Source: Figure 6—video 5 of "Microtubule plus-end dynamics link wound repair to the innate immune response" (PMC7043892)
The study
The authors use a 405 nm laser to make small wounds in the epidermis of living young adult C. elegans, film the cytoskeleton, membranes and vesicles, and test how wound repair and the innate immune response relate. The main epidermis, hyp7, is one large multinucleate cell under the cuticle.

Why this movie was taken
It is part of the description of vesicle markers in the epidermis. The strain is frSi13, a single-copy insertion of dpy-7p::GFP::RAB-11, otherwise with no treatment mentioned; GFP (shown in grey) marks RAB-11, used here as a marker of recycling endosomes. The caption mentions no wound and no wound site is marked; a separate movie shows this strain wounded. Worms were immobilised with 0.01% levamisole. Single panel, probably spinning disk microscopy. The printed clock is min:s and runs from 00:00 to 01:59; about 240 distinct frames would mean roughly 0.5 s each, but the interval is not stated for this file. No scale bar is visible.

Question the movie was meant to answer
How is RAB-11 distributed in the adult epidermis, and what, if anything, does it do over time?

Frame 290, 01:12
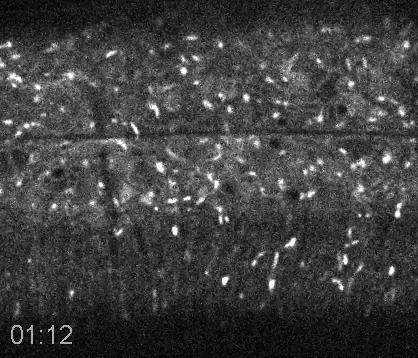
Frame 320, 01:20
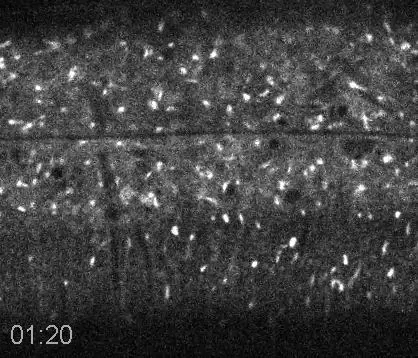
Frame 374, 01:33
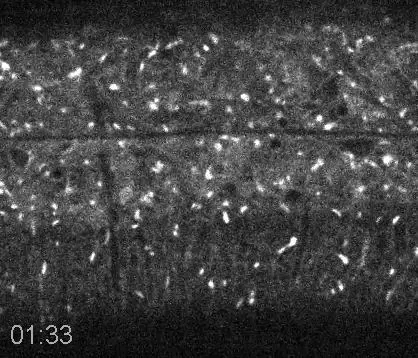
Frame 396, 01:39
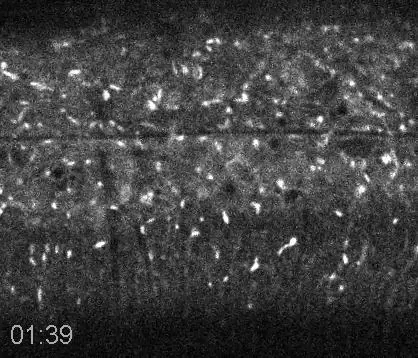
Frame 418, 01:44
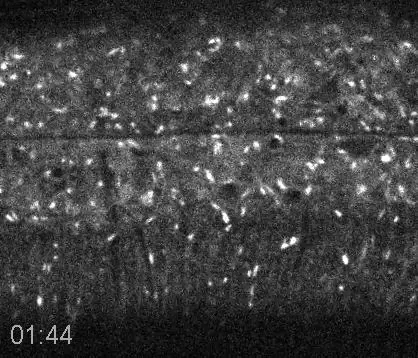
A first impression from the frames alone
An anchored flank endosome meets a series of carriers on one path but does not capture them all. Seen: a bright body keeps its place from about 1:12 while carriers pass outward at 1:26, 1:37 and 1:48 to 1:49. Some adjoin it or are joined by a RAB-11 thread, and at least one passes without stopping. It is about a quarter dimmer after its companion leaves near 1:46. Inference: a tethered station beside a shared track may exchange membrane selectively, with contact duration or cargo deciding between passage and docking. Fusion is not resolved.

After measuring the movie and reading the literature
Parked endosome trades material with some passing vesicles
In the skin of one living worm, a recycling endosome parked on a short side spur of a transport track seems to hand signal to, and take it back from, some of the vesicles that stop beside it, but whether their membranes join is untested.

The decisive tests, a second-colour cargo or photoconvertible RAB-11 and depth information, cannot be run on this one-colour, one-plane movie. Of 14 encounters examined at three flank bodies, 5 balance and 9 do not.

Recycling endosomes in the worm's main epidermal cell move along fixed curved routes on the flank. The first reader picked one bright body that seemed to meet passing carriers without capturing them all. The body is real, but it sits at the blind end of a short spur off the track. The place had been used before: a spot parked there at 22-31 s and was gone before a thread tip was left there at 53 s. The body grew at about 65-74 s.

The carriers at 1:26 and 1:37 did not simply pass outward. Both came from above and stopped at the junction. Near 88-90 s a piece left the body, which fell from 12.5 to 10.0 thousand units. The piece (2.6) joined a waiting carrier (2.8) to make an object of 5.3-6.3. That object returned, the body rose to 12.9 and a 2.6-2.8 object left. A second carrier then joined it, and a larger object left as the body fell to 10.7. A second flank body twice showed a matched step, once taking in a carrier and once shedding an object. These five body steps exceed the largest step of the same body in quiet runs, and free moving carriers doubled in only 1 of 56 two-second windows.

Other measurements go against a tidy ledger. The departure at 105 s leaves thousands of units missing, although the body is then a quarter dimmer, as the reader said. Two later events at this body and two at the second do not balance. At a third body, three contacts left little lasting change, and one carrier vanished without a matching gain. A stretch with threads attached (77-81 s) varied as much as an encounter. The body's display is clipped.

One carrier passed at 1:48. The body dropped slightly then too, so even that is not a certain bypass. What decides passage or docking is untested.

Drift and bleaching do not explain the steps. Docking of separate vesicles without fusion does fit them and remains the main rival.

The source paper's RAB-11 figures and supplements give speed, tracks and wound recruitment, not this behaviour. The nearest paper opened shows Rab11 kiss-and-run on SNX1 sorting endosomes in worm intestine and HeLa cells. What remains new is the tissue, the spur, and one sequence in which signal given out appears to come back.

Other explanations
1) Docking without fusion: separate vesicles bundle, travel together and separate. For: fits all 5 balanced steps equally well. Against: thread-like links are seen, though blur could make them. About 40%.

2) Optical overlap at different depths. For: single plane, and it fits the 108.5 s merge. Against: carriers stop and reverse at the junction, and isolated objects keep changed signal after separating. About 15% for the whole set.

3) Focus change, bleaching or clipping. For: slow decline after 109 s, missing signal at 105-107 s, body clipped. Against: mean brightness does not fall, other spots do not dim together, quiet-run steps are small. About 10%.

4) RAB-11 leaving or joining membrane without membrane moving. For: could explain unbalanced events. Against: discrete fragments appear in the balanced ones. About 5% for those.

5) Ordinary pausing at a track end or crossing explains the parking place. For: same place used twice; compact parks reuse spots more than random track points (28 vs mean 11.5 of 160). Against: that null ignores track density and threshold flicker. Compatible with the leading reading.

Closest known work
Nearest, opened in passages: PMC9359993 (Nat Commun 2022, FERARI). Same: in live C. elegans, Rab11 vesicles dock on a sorting endosome for seconds and leave (kiss-and-run, about 7-s steps), are reported dimmer before docking than after, and Rab11 tubules also pinch off; cargo is proposed to set kiss duration. Different: intestine and HeLa cells, two colours, SNX1 as docking compartment. Left as new here: the epidermis, a parked body that is itself RAB-11-positive, its place on a spur off a track, and one case where signal given out appears to come back at the next contact (one sequence, 88-95 s).

Abstracts only: PMC7239482 (tubules breaking away from recycling endosomes in worm intestine); PMC3091875 (tubule fission from early endosomes). The FERARI group's earlier first report of Rab11 kiss-and-run was not found or opened.

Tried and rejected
- Small-disc (3 px) signal showed only a 7% fall because of clipping; replaced by components and a wider disc.
- Area above 130 gave nonsense where the body fell below threshold; discarded.
- Park-reuse test: excess, but null too simple.
- Idea that fragments have a standard size: dropped; sizes range from about 1.9k to 3.4k and beyond.
- Contact duration as the deciding factor: one clear passing carrier, so not tested.
- No scale bar, so no distances in micrometres.

